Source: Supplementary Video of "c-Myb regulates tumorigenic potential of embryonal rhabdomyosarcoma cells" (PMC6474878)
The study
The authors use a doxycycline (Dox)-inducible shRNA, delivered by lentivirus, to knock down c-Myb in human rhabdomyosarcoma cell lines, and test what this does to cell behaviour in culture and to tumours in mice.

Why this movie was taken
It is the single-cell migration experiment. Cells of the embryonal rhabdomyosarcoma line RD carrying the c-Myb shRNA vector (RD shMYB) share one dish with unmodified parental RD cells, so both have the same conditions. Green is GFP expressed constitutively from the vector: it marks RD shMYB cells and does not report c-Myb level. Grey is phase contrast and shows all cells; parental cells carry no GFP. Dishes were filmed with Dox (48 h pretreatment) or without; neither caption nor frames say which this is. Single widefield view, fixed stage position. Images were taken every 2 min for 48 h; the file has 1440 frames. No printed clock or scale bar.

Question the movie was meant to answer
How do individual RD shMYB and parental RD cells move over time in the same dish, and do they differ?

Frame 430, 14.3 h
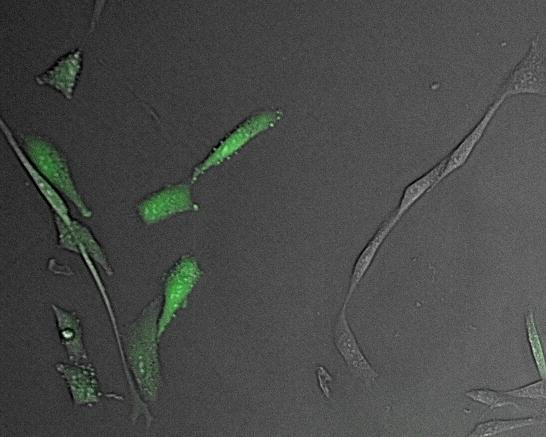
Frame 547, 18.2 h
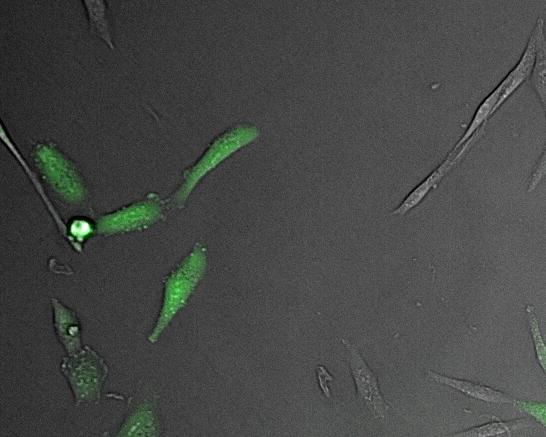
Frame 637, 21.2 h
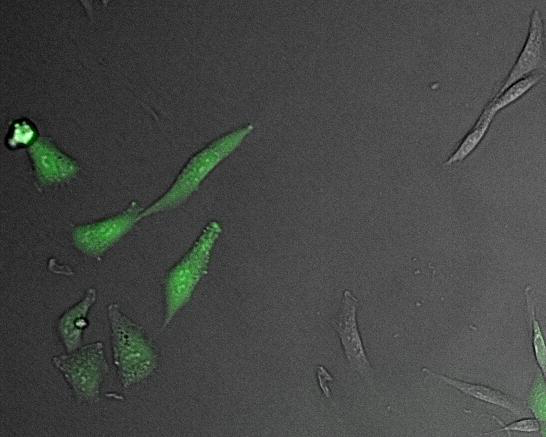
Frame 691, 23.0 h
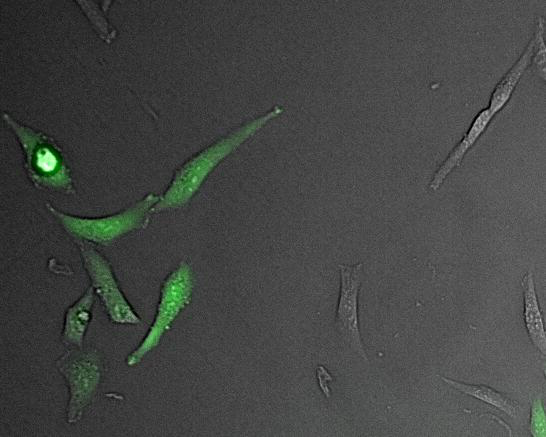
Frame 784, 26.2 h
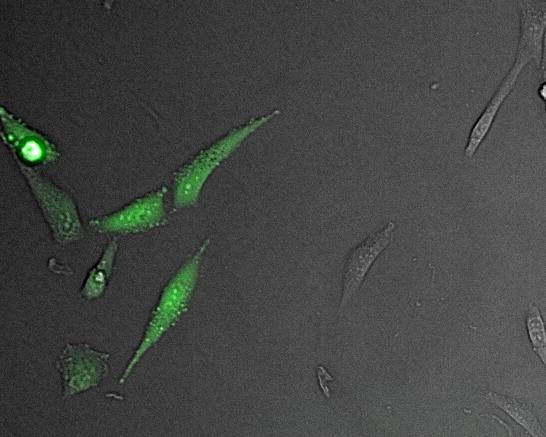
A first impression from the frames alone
Process tips return to the same substrate spots for about 38 h, far longer than the 0.5-1 h memory in the summary. Frames: the bright spindle's upper tip lies at nearly the same place at 9.6, 11.0, 13.7, 20.5, 26.1, 30.2, 34.3, 37.0, 39.7, 43.9 and 48.0 h, despite many full retractions between. The partner's outer tip likewise stays within a small zone from 4.1 h to about 43 h, with modest drift. A fragment beside the lone parental cell stays put, so the stage is stable. Established: retraction fibres, adhesion remnants and deposited matrix can guide regrowth. Inference: cells may be held in a territory by long-lived adhesive footprints, so being local could mean being tethered to old sites rather than failing to polarise. A constant cell length and axis could also put the tip back at the same place.

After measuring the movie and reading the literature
Cell arm keeps regrowing to the same spot
In one film, a tumour cell repeatedly pulls back one arm and regrows it (13 counted visits over about 37 hours), each time stopping within a few micrometres of one spot although its body has drifted; what marks the spot was not tested.

The tests that would identify a cause (removing or staining residue, labelling adhesions) cannot be run on this film. A stricter movement test also came out inconclusive. Both limit what follows.

A spindle-shaped labelled rhabdomyosarcoma cell stretches one arm toward open dish, withdraws it and stretches it again. Debris is still after the first hours and no frames are spliced. In 13 of 13 counted visits between 10.7 and 47.9 h the tip's furthest point lies between 234 and 245 px along the cell axis, although the body drifts (SD 19 px); tip position does not follow body position (slope -0.07, 95% -0.17 to 0.05). Visits were picked by a cutoff. Without it, 19 extensions, at least three of them incomplete, scatter by 8.7 px against 26.5 when arms are shuffled among body positions. Constant arm length therefore fails over the whole record. Between neighbouring visits the body barely moves, and there the same comparison is not significant (p=0.14).

The partner does the same before 28 h: nine extensions within 4.2 px, null about 38 (consecutive test p=0.06). Then its limit advances about 27 px, slips back, and follows the body (slope 0.74). A third labelled cell is not anchored. The inner ends of the two anchored cells are not anchored either, nor is one end of the one parental cell that could be tracked (5 peaks). The count is two outer arms in one field, one of them only for part of the film. Treatment is unknown, so nothing follows about c-Myb.

What sets the spot is inferred. Ground conditioned by earlier contact fits best, and the partner's moving limit speaks against a fixed flaw. But no residue is visible, a surviving fibre too thin to see is possible, fixed streaks cover the background, and a dim neighbour reached beyond the bright cell's spot without the bright cell following.

'38 h memory' is too strong: gaps are 0.2 to 3.8 h, the longest with the arm partly out, and each visit could renew the mark.

The source paper tracks nuclei; its Fig 5 and supplementary text do not treat arm tips. Supplementary Fig 5 could not be opened as an image. The nearest work, d'Alessandro and colleagues (PMC8257581), showed whole cells reversing at edges of their own footprints on printed lines; fibroblast membrane tracks can last days (PMC10431708). What remains new is a single arm tip with a nearly fixed stopping point on a plain dish, in two cells. Removing residue between visits, with membrane and integrin labels, would decide it.

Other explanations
1. Constant length and axis from a nearly fixed body. Rejected for the long record (bright 8.7 against 26.5 px; partner before 28 h 4.2 against about 38; p<0.001), but between neighbouring visits, when the body hardly moves, it cannot be excluded (p=0.14 and 0.06) and it suits the partner after 28 h (slope 0.74). As a full account about 5%.
2. A thin retraction fibre survives and is refilled: about 20%. For: fibres seen during retraction at frames 721 and 919; thin ridges precede visible regrowth. Against: averages of several deep retractions show none reaching the spot. Fibres below resolution would be missed.
3. Pre-existing scratch, sticky patch or coating edge: about 14%. For: fixed diagonal streaks across the background, including near the spot. Against: nothing distinctive at the spots, another cell passed, partner's limit moved.
4. Signals or contact from neighbours: about 5%; not tested.
5. Drift, splice or tracking artefact: about 1%; raw frames and separate trackers agree.

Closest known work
PMC8257581 (d'Alessandro 2021), opened in passages: nearest. Same: isolated cells reverse at the edge of ground they have visited; long-lived footprints with fibronectin and laminin; tested with conditioned surfaces. Differs: whole-cell oscillation of MDCK and Caco2 on printed fibronectin lines with a growing range. Its RPE1 cells oscillate without growth, cause left open.
PMC10431708 (2023), opened in passages. Same: adhesive membrane tracks from retraction fibres, stable for days, called spatial memory. Differs: fibroblast tracks read by cancer cells.
PMC4167701 (filopodia adhesions during lamellipodia cycles), listing only: smaller scale.
PMC6863396 (rear retraction), listing only.
Left as new: repeated stopping of one arm tip, not the whole cell, at a nearly fixed point on a plain dish, in 2 sarcoma cells of one film, without a tested cause.

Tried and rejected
Drift and splices: none that matters. GFP-only tips missed thin arms; replaced. Straight-line trace missed the partner's curved arm at 22-23 h, so its gap list and residue test are dropped. The apparent fibre in the mean of all retracted frames came largely from frames near regrowth. Upper-left cell's 'anchored' end is the image border: excluded. Special substrate mark: none found. Stricter consecutive-visit null: not significant. Parental control: tracked in 238 frames, only 5 usable peaks at one end. Approach speed and 'stops almost dead': withdrawn, because the tracker sees the thin arm late.

